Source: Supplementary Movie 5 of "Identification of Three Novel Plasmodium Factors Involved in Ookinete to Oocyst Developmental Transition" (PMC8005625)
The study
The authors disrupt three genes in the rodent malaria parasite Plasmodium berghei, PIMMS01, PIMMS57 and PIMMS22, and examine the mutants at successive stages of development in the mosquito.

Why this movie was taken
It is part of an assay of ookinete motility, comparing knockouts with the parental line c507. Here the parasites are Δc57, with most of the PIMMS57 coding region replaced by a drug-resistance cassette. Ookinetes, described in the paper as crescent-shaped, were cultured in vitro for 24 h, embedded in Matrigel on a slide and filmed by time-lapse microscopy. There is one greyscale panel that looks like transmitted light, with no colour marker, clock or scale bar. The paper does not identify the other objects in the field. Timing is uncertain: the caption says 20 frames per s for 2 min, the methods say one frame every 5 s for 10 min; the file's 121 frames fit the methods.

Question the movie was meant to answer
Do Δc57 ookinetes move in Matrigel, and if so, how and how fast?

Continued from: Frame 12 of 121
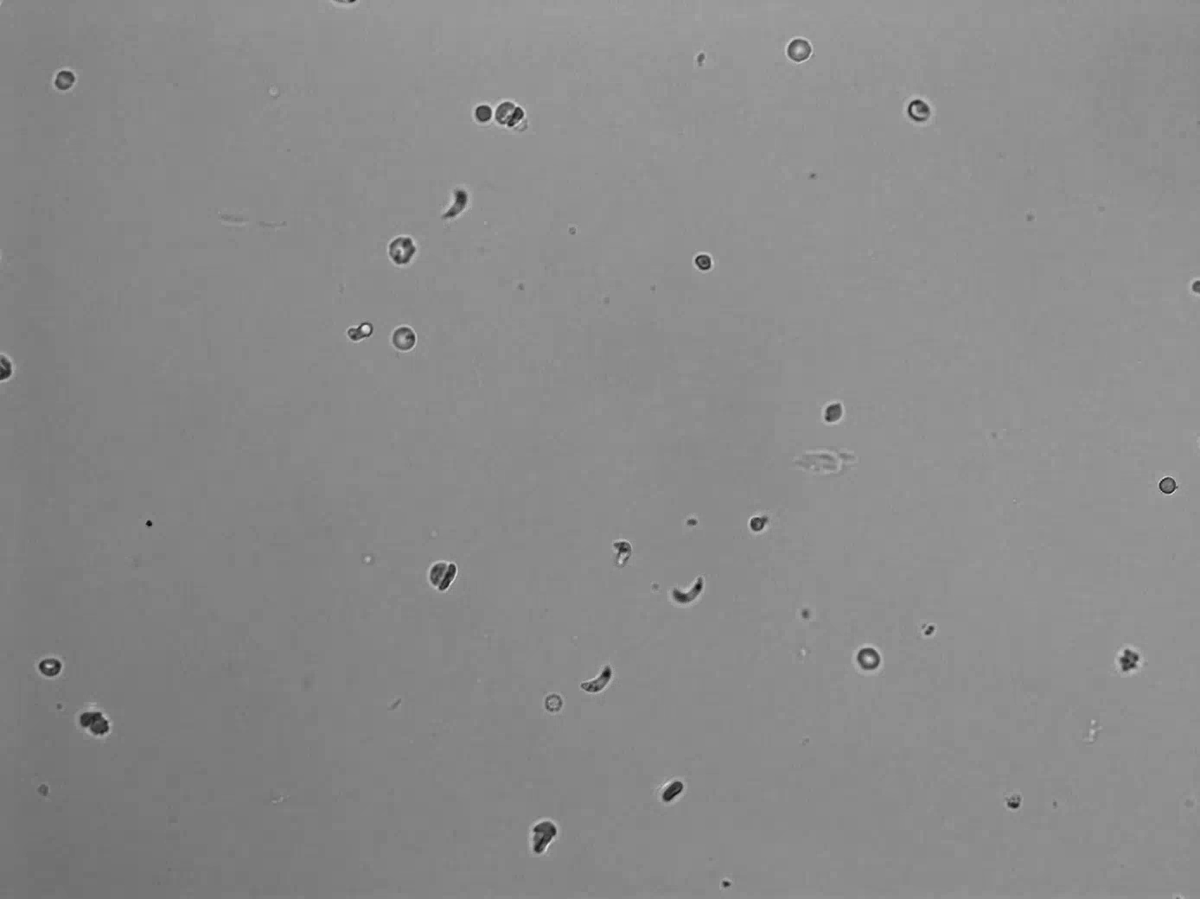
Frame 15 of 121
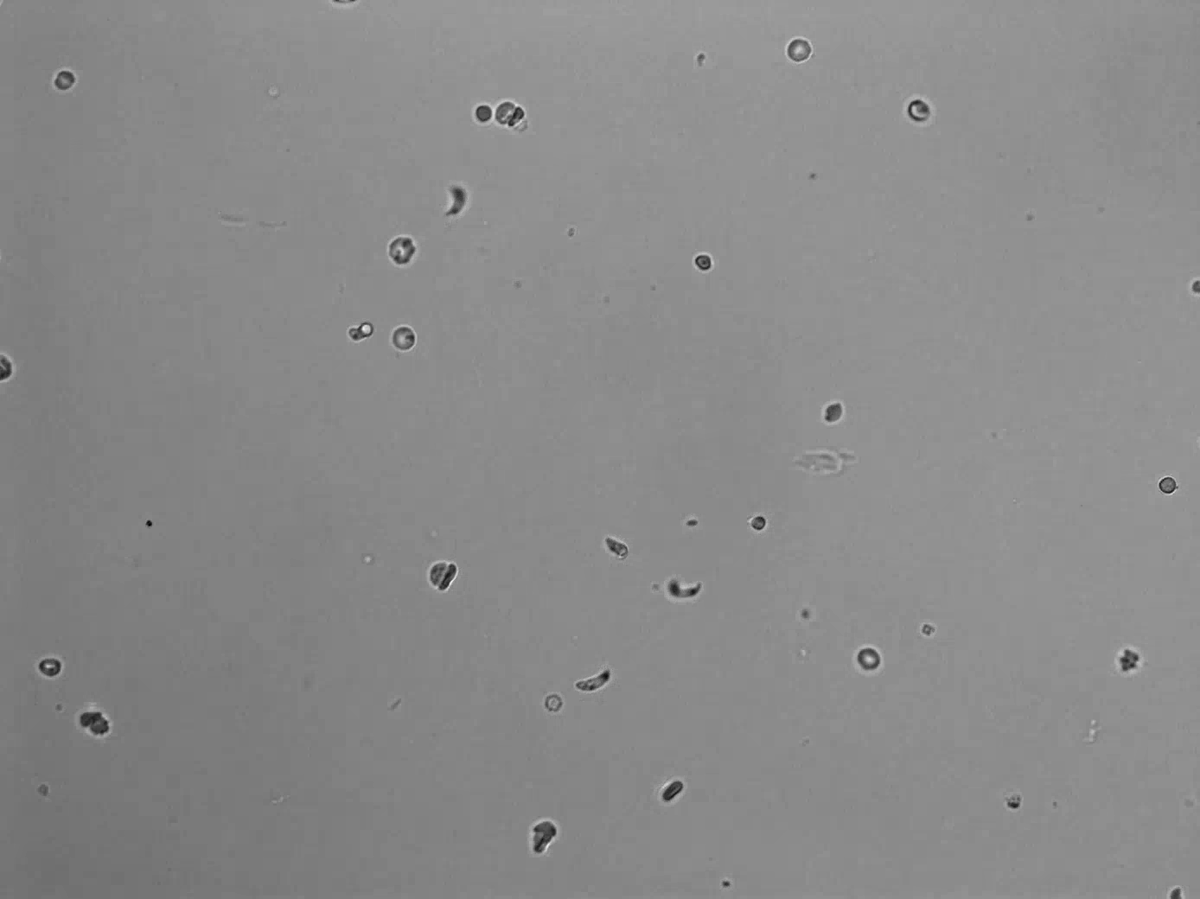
These Δc57 ookinetes still turn in depth as they advance, and two are coming back out of tilted views. Over three intervals, about 15 s by the methods' timing, the translucent parasite's sideways cap lengthens into a narrow oblique front while its tail folds in behind. This supports the earlier tilt reading: the body has swung back toward the image plane on a new heading.

The formerly hooked crescent keeps rotating. Its outward end rises and broadens while the granule-marked end dips, so it turns more than it travels. The rod below the pair begins to flatten again and pushes its lower end forward by roughly an eighth of a body length, probably by rolling as it glides.

The central cell's tail disappears on one side of its disc and a faint pale tip shows on the other, as if the cell has swung through the viewing axis; its speed there is hidden. A dark body also edges in at the field's lower margin, probably another moving ookinete. Red cells stay fixed, and no full helix has been completed.

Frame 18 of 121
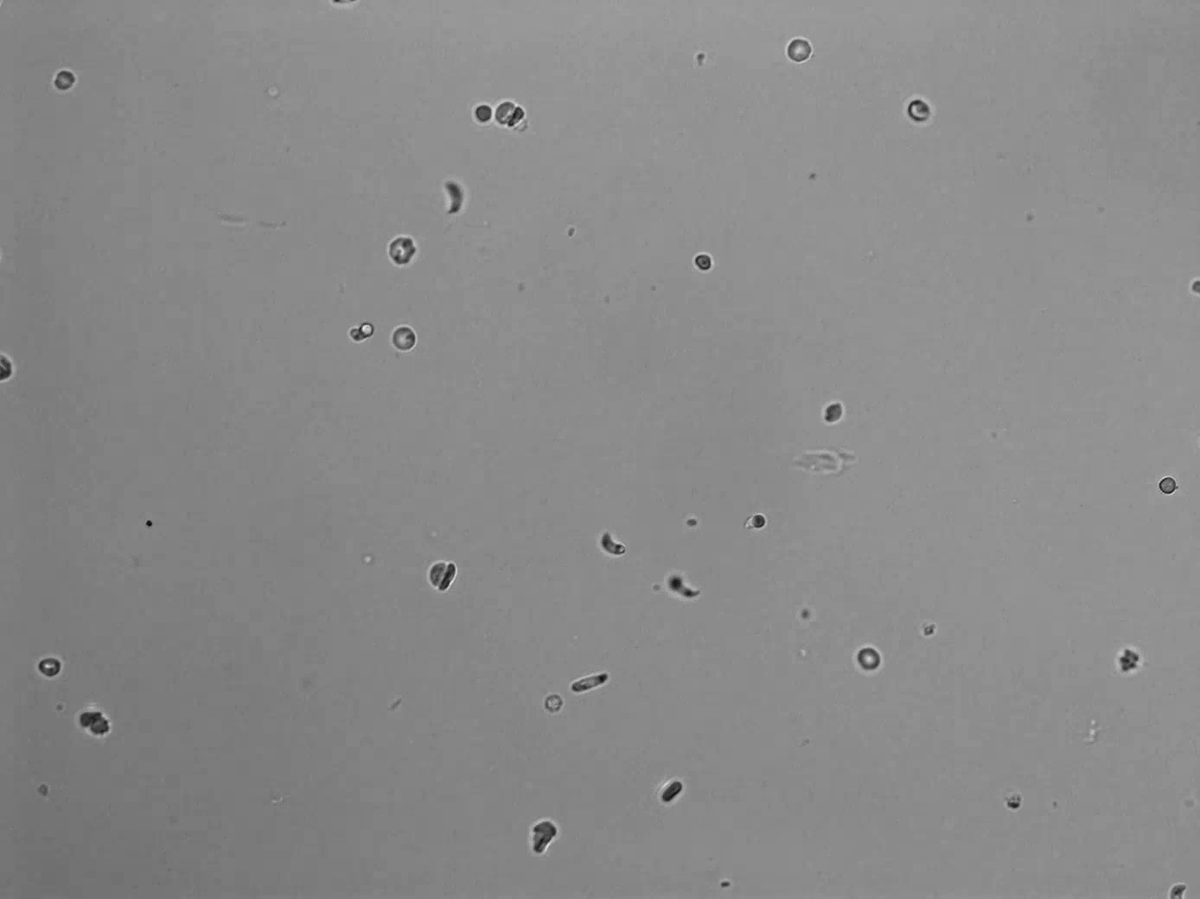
The Δc57 ookinetes keep gliding while they rotate, and most of the motion over these roughly 15 s is reorientation rather than long travel. The translucent parasite unfolds from a narrow oblique body into a dark crescent, its forward end pushing slightly ahead; most of the change comes after the first interval. A curved cell rolling until its bend faces the viewer would look like this, though active flexing is possible.

The formerly hooked parasite does something different: one end condenses into a dark disc while the other thins to a tail and swings downward. It is probably tipping into depth, so its apparent shortening need not mean a slower motor. The rod below the pair loses its bend as its lower end advances by roughly an eighth of a body length, again coupling roll to glide. The crescent near the round cell straightens a little, its broad end moving sideways.

The body at the lower margin moves farther into view, supporting a motile parasite there. Landmark red cells hold still; a repeated helix remains undemonstrated.

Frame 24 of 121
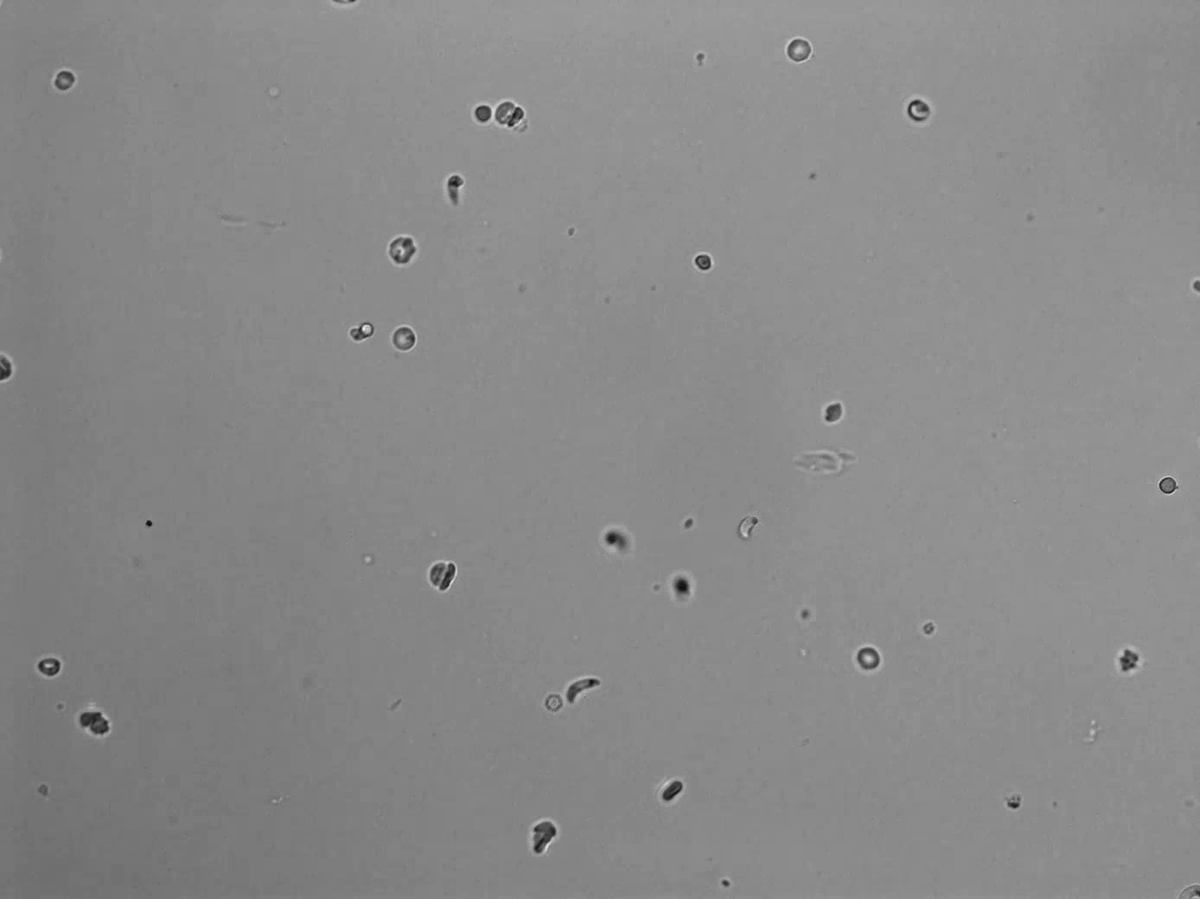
Two Δc57 ookinetes now carry their bodies out of the focal plane, so their gliding has a real depth component. Over about 30 s, the translucent parasite folds from a crescent into a blurred dark spot with a faint tail. The formerly hooked cell keeps its disc while its tail shortens and then disappears in the last step. Nearby red cells stay sharp and fixed, so the focus itself has not shifted. Both cells are probably pointing steeply along the viewing axis, which hides their speed.

The central parasite does the opposite, opening from a disc into a pale crescent, which supports the earlier end-on reading. The crescent near the round cell straightens, then becomes a dark head with a tail that draws in, probably another tilt. The body at the lower margin shows itself as a strongly curved ookinete sliding round its own arc along the edge of the field.

The rod below the pair bends again within about 15 s, but to the opposite side from its earlier crescent, then slides, its lower end hooking round as its trailing end follows. A stiff, curved cell rolling about half a turn explains this reversal, though a full helix is still not proven.

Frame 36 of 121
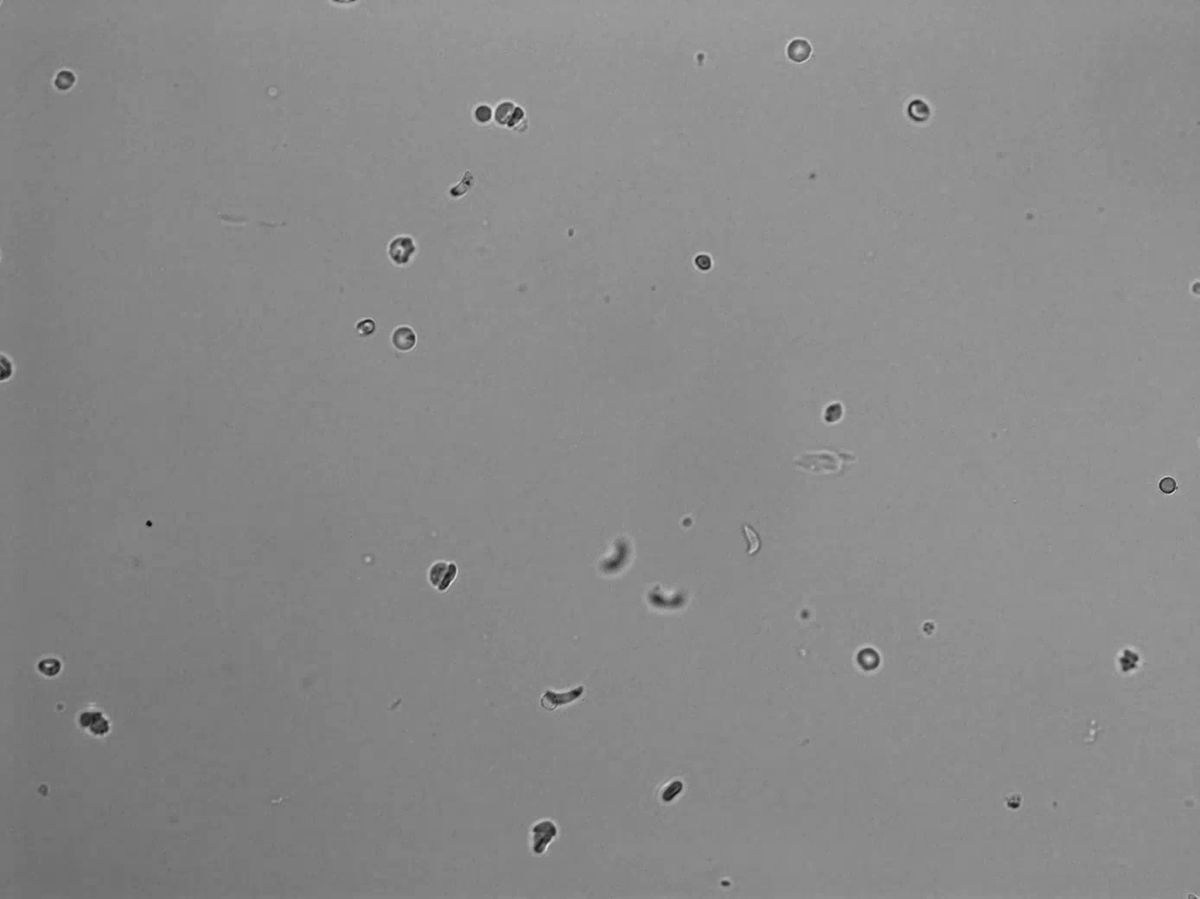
Δc57 ookinetes now show linked rolling and gliding most clearly, as a chiral corkscrew would require. Over about 60 s, the rod-like parasite below the pair straightens and bends back to the side it showed about 1.5–2 min earlier, while its trailing end moves forward by roughly half a body length. With its previous reversal, that makes about one full turn of a stiff, curved body, though active flexing is possible. In work on wild-type *P. berghei* ookinetes in Matrigel, one helical loop takes 1.6 ± 0.4 min (PMC4286792), so this timing is similar. Its front meets and overlaps the pale round cell without halting. The central pale parasite also reverses its bend while shifting slightly.

The two blurred ookinetes open from end-on spots into crescents, supporting the earlier tilt reading; they stay out of focus, so they are now gliding at another depth. Both swing by roughly a quarter turn.

A two-lobed, refractile body beside a sharp red cell, which has held its place since the start, begins to shift and shorten after about 2.5 min. It is probably an ookinete standing nearly end-on that has only now begun to move. Red cells hold still.

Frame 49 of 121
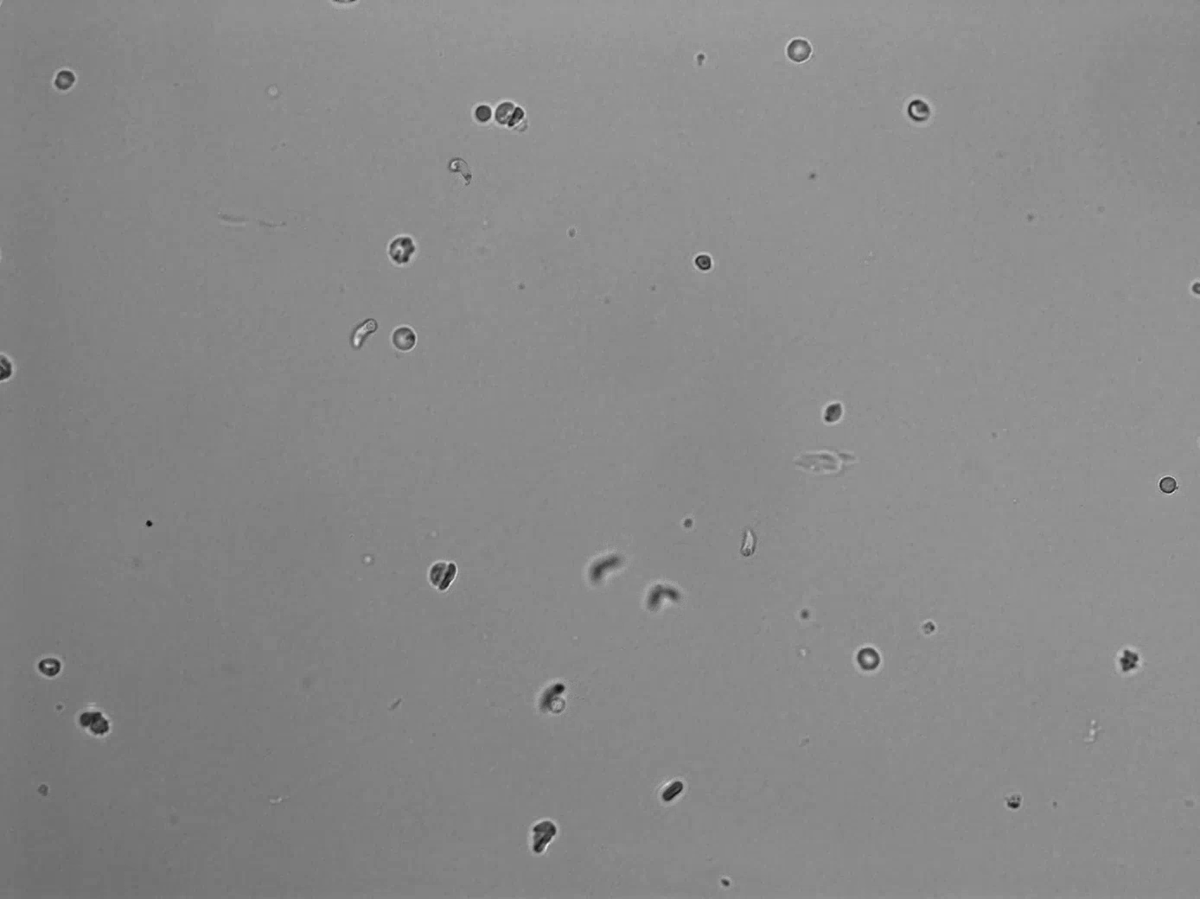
Δc57 ookinetes now repeat the rolling that corkscrew gliding requires. Over about 65 s, both blurred parasites pass from crescents through nearly straight views to crescents curved the opposite way, with little net travel. A stiff, curved cell making about half a turn on its axis explains this sequence, though active flexing remains possible. The rod-like parasite straightens and reverses its bend again, its third reversal, so it has probably completed about one and a half turns. It also draws its trailing end forward by nearly half a body length and curls around the pale round cell, blurring as it probably moves deeper or shallower.

The parasite that had stood still beside the sharp round cell now opens steadily from a small oval into a pale crescent, which confirms it as an ookinete coming down from an end-on position. The upper parasite, farther off, changes from a rod into a disc with a tail, probably tipping end-on. The red cells remain fixed.

The handedness of this rolling cannot be read here, because the direction of tilt in depth is unknown.

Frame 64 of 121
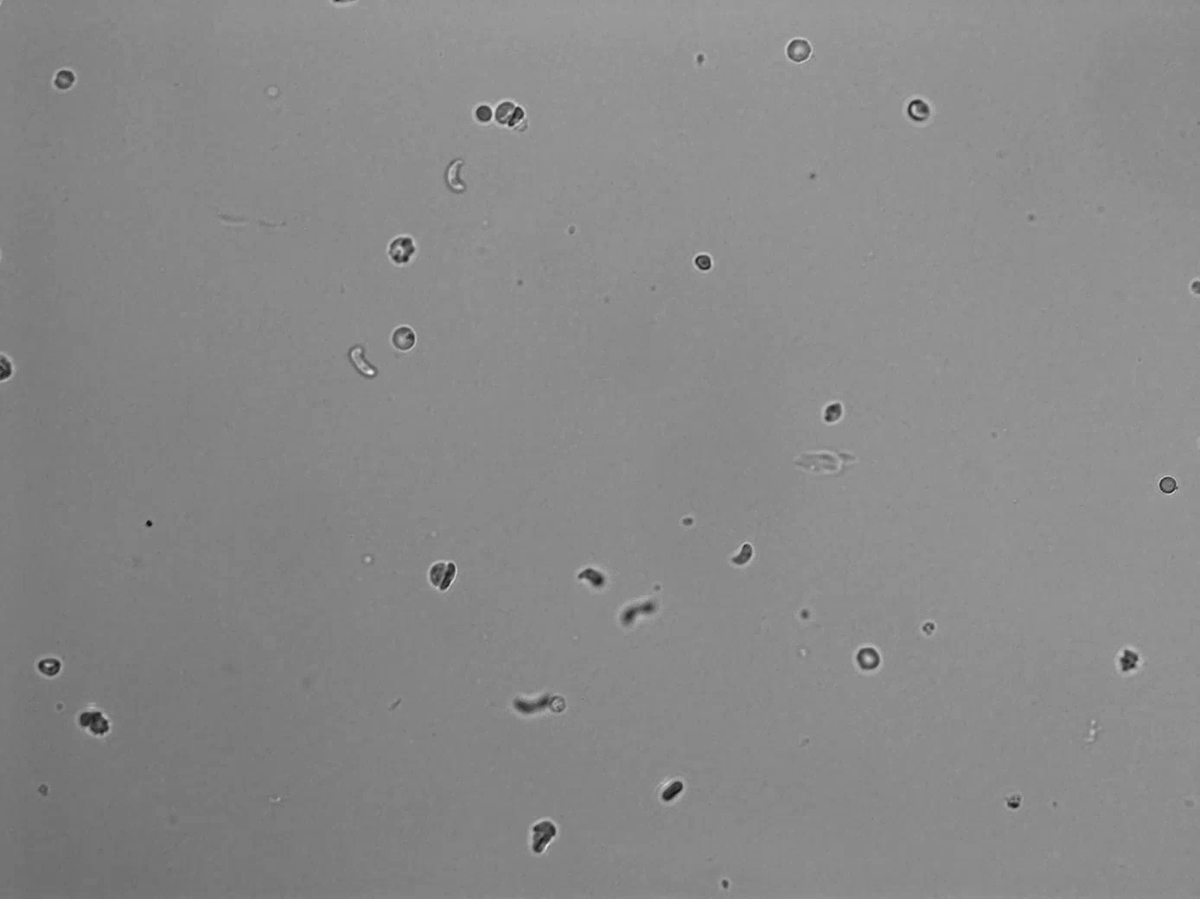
Δc57 ookinetes keep gliding, and the formerly hooked parasite now completes a whole rolling cycle. Over about 75 s it passes from an arch through a straight rod and a J shape to a crescent bent the other way, then straightens and arches as at first, while drifting on by about half a body length. One turn in roughly 1.5 min is close to the helical period known for wild-type ookinetes. It also moves off a stationary speck of debris that it had overlapped. Its translucent neighbour straightens, shrinks to an end-on spot, then reopens as a sharper crescent, probably returning toward the focal plane.

The parasite beside the sharp round cell shows a simpler path. It slides along its own curve, its lower end leading and its tail drawing in by roughly three-quarters of a body length, near 6 µm/min if it is 10 µm long. It stays in focus and keeps its bend facing the fixed red cell, with little sign of rolling. The central and upper parasites also emerge from tilted views.

The rod-like parasite reverses its bend once more and swings away from the round cell it had curled around, leaving that cell in place. The cell was therefore no lasting trap.

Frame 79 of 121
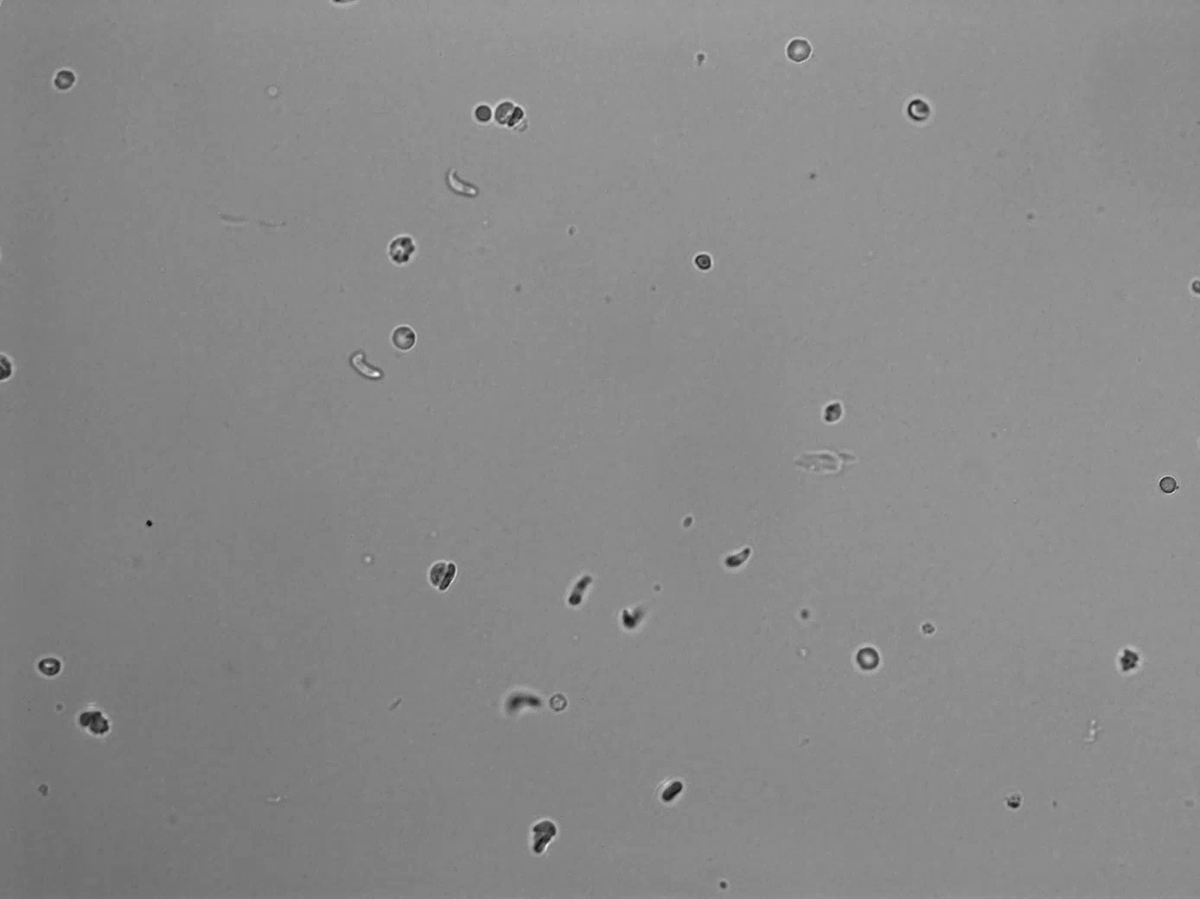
Δc57 ookinetes keep rolling and gliding, but their pace now clearly differs from cell to cell. The rod-like parasite straightens, then bends the opposite way over about 75 s, adding another reversal to those seen earlier. Such repetition favours continued axial rotation of a stiff curved body, though active flexing remains possible. It also draws its tail clear of the fixed round cell, yet gains only a small fraction of its length in the image plane.

The translucent parasite slides round its own curve and straightens, swinging its leading end downward, while its formerly hooked neighbour shortens to a dark spot, probably tipping into depth again.

The upper parasite stays sharp and follows its bend by roughly a third of a body length. The one that had seemed to circle beside the red cell now advances only about a sixth, so its earlier speed was not sustained. Its grip or motor activity may fluctuate, but the frames cannot say which.

